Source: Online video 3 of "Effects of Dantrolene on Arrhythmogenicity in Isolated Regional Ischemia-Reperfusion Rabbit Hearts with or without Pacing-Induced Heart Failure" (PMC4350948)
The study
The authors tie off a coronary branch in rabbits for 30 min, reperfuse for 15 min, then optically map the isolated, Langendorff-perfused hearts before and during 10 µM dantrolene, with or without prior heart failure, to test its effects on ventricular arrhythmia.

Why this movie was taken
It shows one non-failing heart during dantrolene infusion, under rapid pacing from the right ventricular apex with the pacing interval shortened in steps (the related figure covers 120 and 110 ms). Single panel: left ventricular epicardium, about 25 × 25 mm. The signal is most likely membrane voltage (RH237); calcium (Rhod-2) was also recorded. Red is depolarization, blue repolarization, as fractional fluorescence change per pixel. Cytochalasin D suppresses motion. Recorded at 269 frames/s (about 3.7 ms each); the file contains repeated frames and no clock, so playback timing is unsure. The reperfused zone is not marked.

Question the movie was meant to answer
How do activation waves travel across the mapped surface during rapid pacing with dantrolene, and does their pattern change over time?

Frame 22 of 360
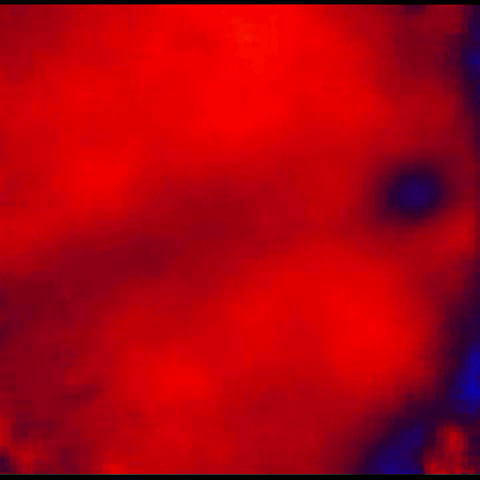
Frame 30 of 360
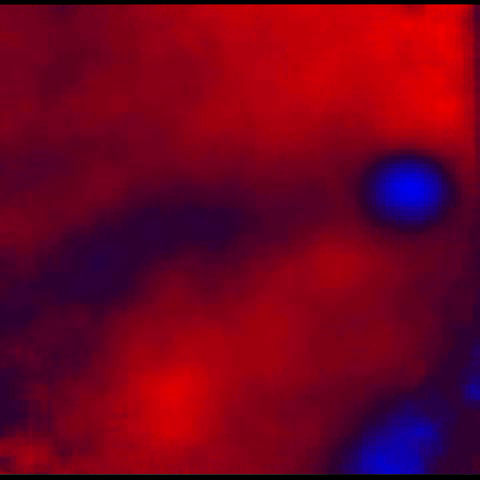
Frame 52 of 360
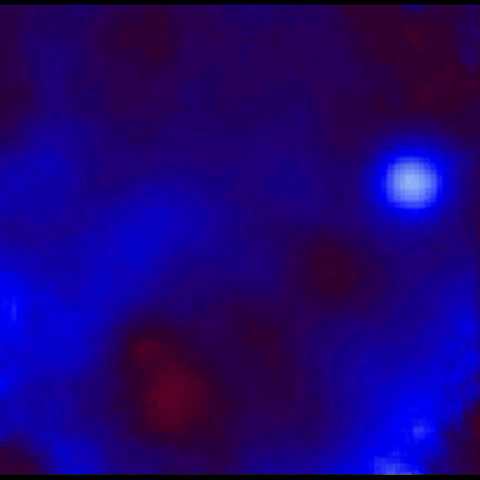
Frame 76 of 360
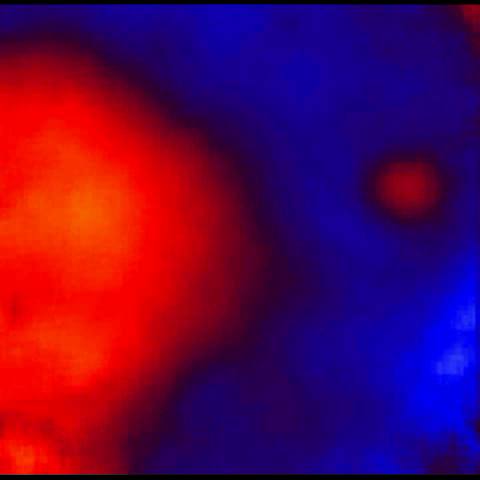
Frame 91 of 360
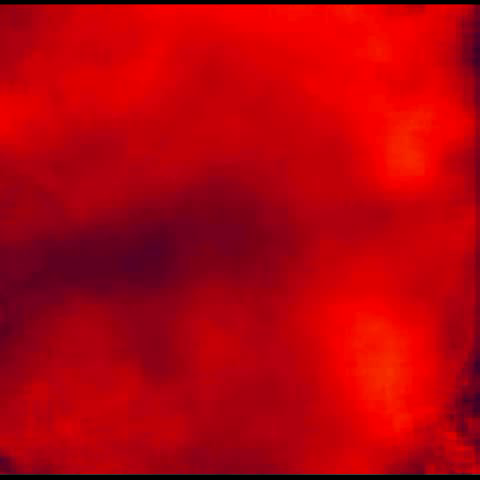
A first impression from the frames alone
The band that recovers earliest becomes the return path for re-entry. Seen: the same oblique band recovers first on beat 1 (21-41) and beat 2 (91-102). A faint strip there is already less repolarized before beat 5 (226), and the beat-5 activation has the same orientation (236). The first returning excitation crosses this band (266-277), and the later arc reappears there (348). The notes describe early recovery and a central re-entry path separately; the frames suggest they are the same muscle. Known: tissue with short action potentials regains sodium current first and can let a wave return while its neighbours are refractory. Inference: regional repolarization set the isthmus position before any block occurred. The band could instead follow fibre direction or a vessel, and the overlap is judged by eye.

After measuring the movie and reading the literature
First-recovering muscle band overlaps the returning wave
In one rabbit heart paced into fibrillation, the strip of muscle where the first returning wave appeared was among the earliest to recover on three of the four paced beats measured before it; why it recovered early, and whether that let the wave return, is untested.

What is missing comes first. This is one induction in one heart, without a fibre map, raw traces or intervention. Whether early recovery caused the return cannot be tested, and the nearest available test, recovery beyond activation order, passed on only one of four beats.

A rabbit heart paced ever faster breaks into fibrillation. The first reader thought the strip of muscle that recovered first was the strip through which excitation came back. I timed activation and recovery at every point after removing repeated frames.

The returning wave starts near the lower flank and fills a strip running left. The earliest-recovering 15% of the surface overlaps it on three of four earlier paced beats (Dice 0.53, 0.56, 0.62; placement p 0.02-0.035); beat 3 fails (0.42, p 0.17). With another recovery reference only two of four pass. Beat 5, just before the return, also overlaps.

Action potentials there are not clearly short, against the first reader's mechanism. Activation order is not a full answer either: the strip is reached early, but earliest activation overlaps the path less than recovery does on all four beats. Among placements activated at the same time, the strip's recovery stands out only on beat 4, after block began (p 0.027; others 0.11, 0.07, 0.80). The frame-226 clue is the foot of the next upstroke. Muscle just above was equally repolarized when the return began, yet fired about 18 ms later, so recovery alone did not steer the wave.

In the same field later, three non-paced waves did not recover first in the strip, though on the last wave it was 8.8 ms early for its activation time. The failing-heart movies do not test this heart's band.

Figure 6(c) draws block along the reperfused border, beside the strip, and a central return; 6(e) shows nodal lines there; 6(d) shows later waves blocked at or leaving that border. No recovery-time overlay appears in the figures opened.

The principle is known: a wave detours round block and re-enters when near-side tissue has recovered (PMC4775046), and in patients early-recovering areas lie mostly near circuit exits (PMC11997619).

My judgement: overlap seen on three of four paced beats in one heart. Near-side tissue beside a border block line is the best reading, at about even odds. An isthmus set in advance is untested. What is left as new is this single optical example.

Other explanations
1. A local early-recovery property set the path before block (about 0.2). For: recovery overlaps better than activation (4 of 4); activation-matched lead on 3 of 4 beats; -8.8 ms in movie 4's last wave. Against: before block, matched placement p is 0.109 and 0.068, beat 3 fails at 0.80; APD does not overlap; in movie 4's last wave band APD50 is 43.9 vs 38.4 ms above. On return, muscle above was as repolarized at frame 262 (-67 vs -69) and more so at 264, yet fired about 18 ms later. A narrower strip does lead muscle above at 260 (-79 vs -60), then trails at 262 (-63 vs -72).
2. Fibre direction or anatomy guides both (about 0.2). For: paced tip and return share an axis. Against or open: speed is not consistently higher in the strip (0.69/0.48, 0.63/0.62, 0.41/0.69, 0.70/0.75 mm/ms strip/above, beats 1-4); no fibre map.
3. Chance, dye, scaling or smoothing (about 0.1). For: one heart, one path, uncorrected p, beat 3 fails. Against: timing is normalised per pixel and overlap survives two references.

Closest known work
Nearest: PMC4775046 (opened), modelling. Same: a wave goes round a block line and re-enters once near-side tissue has repolarized; the index marks exit sites. Differs: simulation, single premature beat, imposed APD gradient.
PMC11997619 (opened): in patients, short repolarization-time areas overlap many ablation targets; 84% near exits. Differs: scar, electrodes.
PMC11601750 (opened): review naming the shortest-repolarization site beside late activation as the expected critical target.
PMC8473906 (opened): rabbit ischemia-reperfusion; nodal lines at the reperfused border and 50 ms APD gradients at block. Differs: failing hearts, hypothermia; no recovery/return overlay in passages read.
PMC7105818 (not opened; abstract): clinical index test.
Left as new: one optical example in an acutely reperfused rabbit heart of recovery timing on paced beats overlapping the first return path.

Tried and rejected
Beat-5 recovery using the trough before the return (Dice 0.71-0.73): circular, replaced by a fixed reference (0.45-0.49). Shortest APD as the overlapping variable: Dice about 0. Faster conduction in the band: inconsistent. Frame-226 clue: upstroke foot. My earlier wording that activation order mainly explains the overlap: weakened, because activation overlaps less than recovery. Movie 1 isochrones wrap. Movie 4 frames 170-200 at 70% recovery appear to count later waves and were not used.

